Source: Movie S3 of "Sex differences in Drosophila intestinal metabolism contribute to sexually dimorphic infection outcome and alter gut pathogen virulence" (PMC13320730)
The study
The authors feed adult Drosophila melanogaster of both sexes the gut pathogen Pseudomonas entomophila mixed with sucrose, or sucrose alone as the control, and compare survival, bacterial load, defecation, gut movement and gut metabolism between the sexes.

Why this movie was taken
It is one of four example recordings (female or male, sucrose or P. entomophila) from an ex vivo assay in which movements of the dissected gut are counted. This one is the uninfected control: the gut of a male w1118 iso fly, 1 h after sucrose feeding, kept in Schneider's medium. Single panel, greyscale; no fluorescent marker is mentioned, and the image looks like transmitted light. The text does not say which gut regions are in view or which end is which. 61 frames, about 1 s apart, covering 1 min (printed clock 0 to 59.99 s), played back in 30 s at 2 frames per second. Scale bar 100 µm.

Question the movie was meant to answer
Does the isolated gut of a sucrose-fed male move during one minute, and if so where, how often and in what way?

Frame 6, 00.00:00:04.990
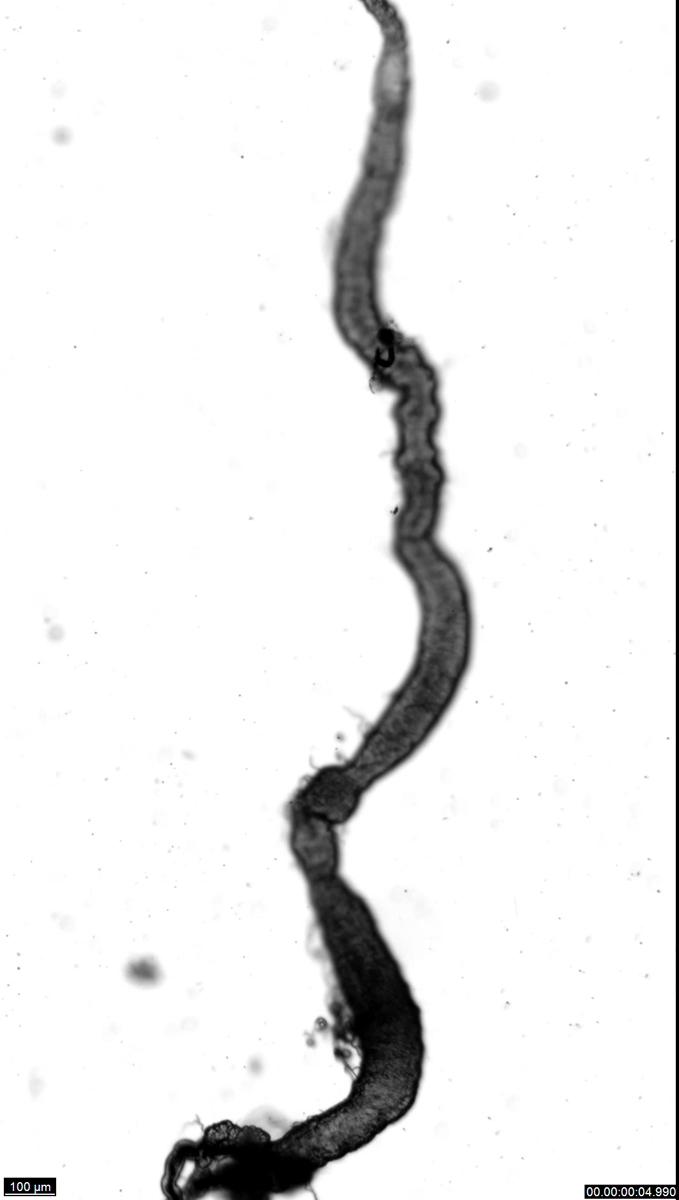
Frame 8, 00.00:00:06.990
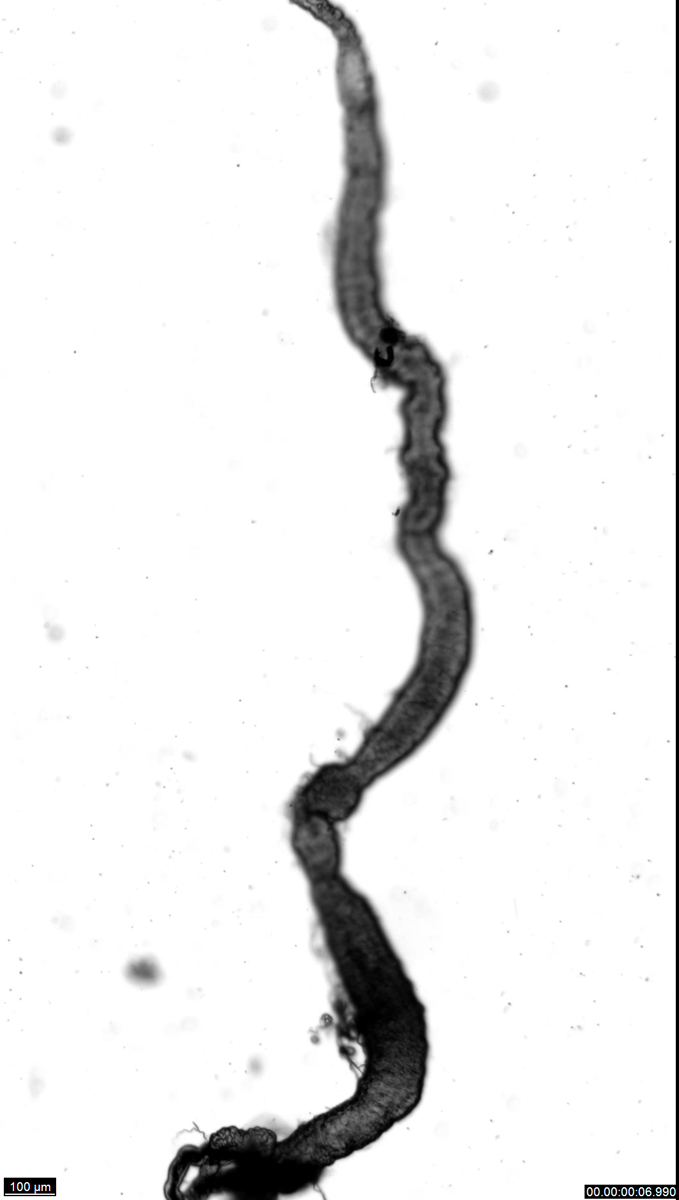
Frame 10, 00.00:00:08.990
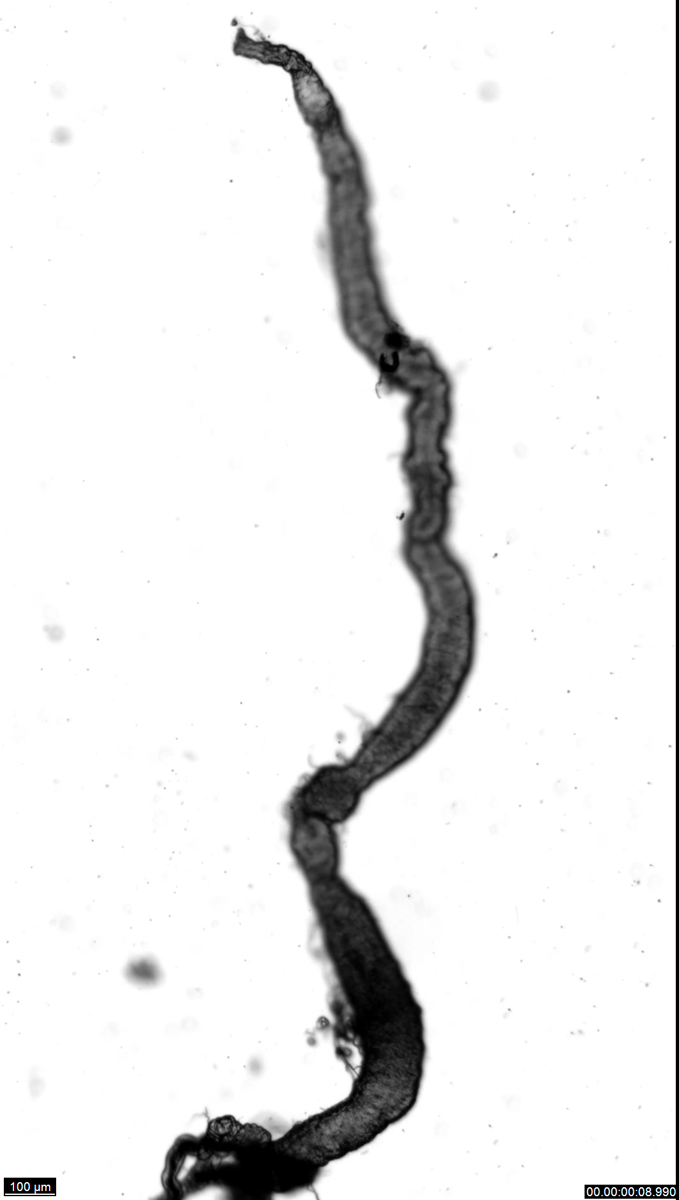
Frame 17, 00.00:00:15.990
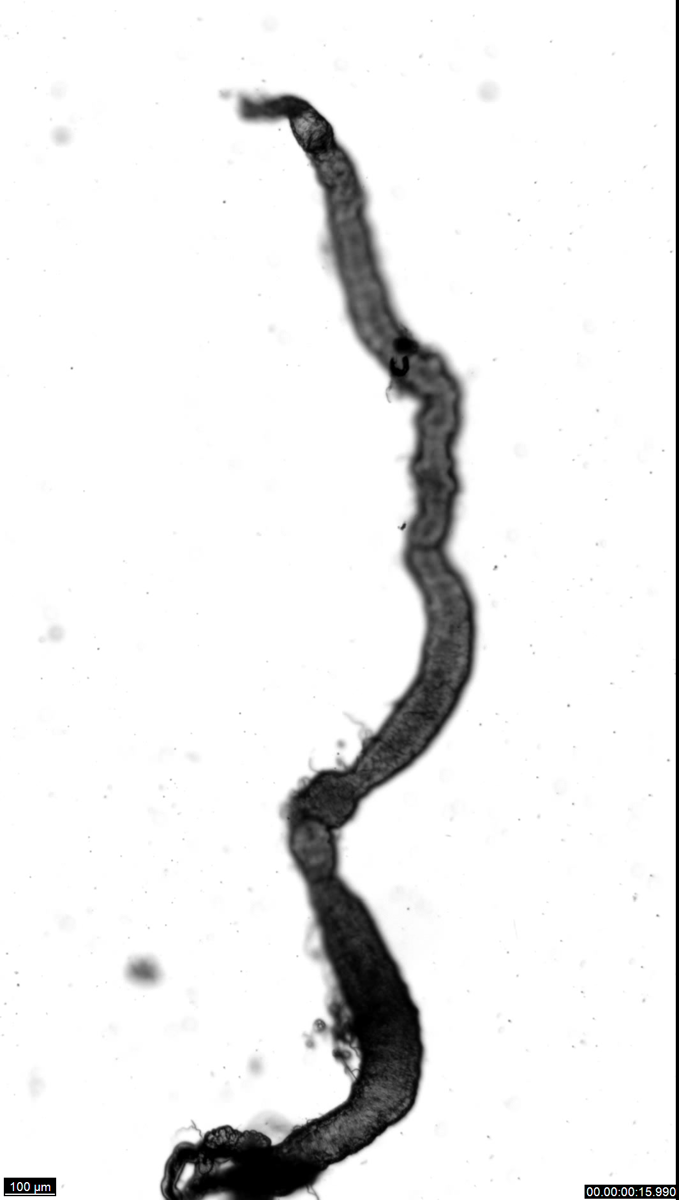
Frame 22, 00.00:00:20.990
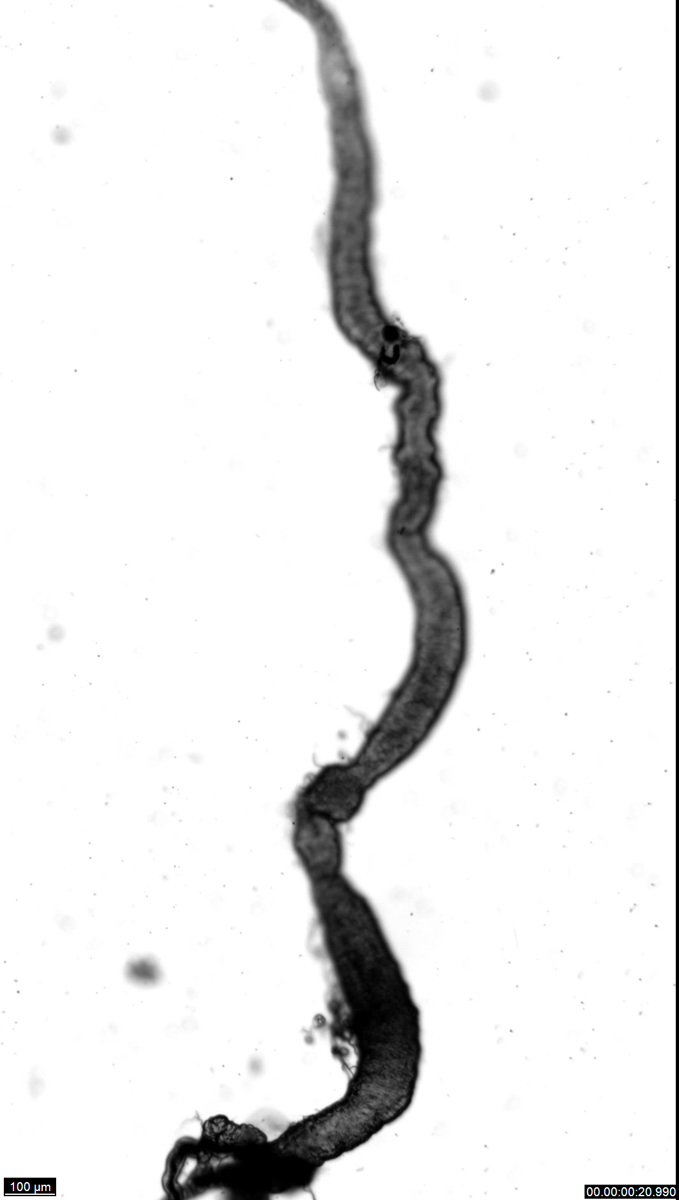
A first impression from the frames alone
Fixed-site pinch fits one clock of about 5.75 s, with one early beat followed by a pause. The notes list pinches at about 5, 13, 19, 25, 28, 36, 42, 48, 53 and 59 s, always at the same place. A single clock starting at 13 s with a 5.75 s period predicts about 13, 18.8, 24.5, 30.3, 36, 41.8, 47.5, 53.3 and 59 s. Within the one-second sampling, eight of these nine slots hold a pinch. The exception is an early, weaker pinch at 28 s followed by a long gap, after which the beat returns on schedule. That resembles an extra beat with a compensatory pause, as expected if the pacemaker lies apart from the ring it drives. The beat also arrives on time at 59 s while the whole gut is displaced, so tugging alone is unlikely to cause it. Amplitude varies from about 3 to 13 µm while the timing holds, so rhythm and strength seem to be set separately. The fit is post hoc, several pinches are near the detection limit, and the 5 s pinch does not fit. The pacemaker is inferred.

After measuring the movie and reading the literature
Gut ring pinches at one spot, roughly regularly
In the one isolated male fly gut filmed here, one narrow ring of the wall pinched ten times in a minute at the same place and fairly regularly, but the film is too short to show that a separate, protected pacemaker drives it.

What cannot be shown comes first. The claim of a clock lying apart from the ring needs many early beats, each followed by a timed next beat. This movie holds one clean example in one gut, so that claim is untested.

What is seen is solid. I measured the distance between the walls along the segment in every frame after following its two ends. Ten of ten pinches listed by the first reader are there, at 5, 13, 19, 25, 28, 36, 42, 48, 53 and 59 s, all 135-144 µm beyond the waist and 2.5 to 13 µm deep; noise is 0.6 µm. The tissue on each side does not narrow and mostly widens slightly. Upper-gut swings are not timed to the pinches and do not predict their depth, so tugging is unlikely.

The beats are more regular than chance: 6 of 9 intervals are 5-6 s, and random events with a dead time are so even in about 0.5% of simulations. A local rhythm of about 6 s in this gut is supported; circular muscle as its effector is inferred.

The compensatory pause is possible but weak. One clock through all ten beats, or with one removed, is no better than shuffled intervals. Removing both the 5 s and 28 s beats gives a good fit at 5.72 s, corrected P about 0.01, but the idea was drawn from these same times. The crucial gap, 25 to 36 s, is 11 s against 11.5 s for two cycles. It disfavours a clock that restarts with little jitter, yet a slowly recovering one would give the same gap, and another 8 s interval opens the train. In shuffled intervals, 3 s is followed by 8 s in 23% of cases. The separate setting of strength and timing is not shown: pinches of equal depth, sampled once a second, fit the data acceptably.

None of the other three movies showed a comparable train, though regions may differ and tracking was partly poor. The paper plots only contractions per minute over all regions; I found no intervals or sites. Its originals, every 200 ms for 3 min, could test the pause. The nearest result I opened is a larval midgut region contracting 10.7 times a minute, nearly the rate here. What is left as new is a beat-by-beat record of one ring in one adult gut: a sound rhythm of a known kind, with an untested pacemaker idea attached.

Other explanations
1. Protected pacemaker with an early beat and compensatory pause (about 0.15). For: 25 to 36 s is 11 s against 11.5 s for two cycles; likelihood ratio against a strict reset clock 690, 18 or 6 for jitter SD 0.5, 0.8, 1.0 s. Against: that ratio assumes the reset clock has no long pauses, yet another 8 s interval starts the train; a shuffled 3 s interval is followed by 8 s in 23% of cases; all-beat and drop-one fits are no better than shuffled. One clean event (1 of 9 interval pairs).
2. Reset, then slow recovery or suppression after an early beat: included in the best explanation; cannot be separated from 1 here.
3. Passive tugging by the swinging upper gut (under 0.05). Tested in a check: swing speed at pinch frames is not raised at any lag from -2 to +2 frames (circular-shift P 0.25-0.77), and pinch depth does not follow swing speed (Spearman 0.05, P=0.88).
4. Focus, drift or compression artefact (under 0.02): constant tissue position, adjacent tissue not narrowing, no repeated frames by mean difference.
5. One-second sampling as the source of variable depth: not excluded. One equal-depth waveform (15 µm) fits the pre-peak-next samples of all ten pinches acceptably (chi-square 19.7 for 30 values); free depths fit better (7.6) with more parameters. So "rhythm and strength set separately" is not shown. The 28 s pinch has the slowest tail, so a double pulse is possible.

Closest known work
Nearest: PMC2933646 (passages read): larval midgut junction region contracts locally at 10.7 ± 3.1 per minute in w1118, dependent on DH31 cells; speculates about Purkinje-like signalling. Same: a localised region and nearly the same rate (10 in 1 min here, one gut). Different: larva, counts only in the passages read. Left as new: adult gut, one fixed ring, beat-by-beat intervals and widths.
PMC6138423 (passages read): ingested bacteria cause longitudinal-muscle spasms in gut, distinguished from circular-muscle peristalsis; no beat timing in passages read.
PMC5735100 (passages read): adult dissected gut contractions per minute; circular muscle likely important; no intervals in passages read.
PMC8533061 (passages read): adult crop-base and larval midgut contractions counted in 30 s windows; no intervals in passages read.
PMC12173514 (passages read): crayfish hindgut rhythm 0.2-0.4 Hz, putative myogenic pacemakers; no early-beat analysis in passages read.
PMC3841069 (blowfly crop rates): not opened, abstract only.

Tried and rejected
- Single clock for all ten beats: no better than shuffled intervals (P 0.54-0.57). One beat dropped: P 0.48-0.52. Three dropped: P 0.12. Only dropping both 5 and 28 s fits well.
- A renewal process with normal intervals of CV 0.25 fits all ten (P 0.50) or drop-one (P 0.45) equally well; drop-two P 0.018.
- Depth against preceding or following interval: Spearman -0.38 (P=0.32) and 0.06 (P=0.87).
- Locking of pinches to upper-gut swings: none. Upper-end tracking was poor; the swing trace in a check used a fixed row of pixels instead.
- Variable pinch strength as a biological fact: not established.
- Which gut region this is: enlarged views did not settle it, so none is named.

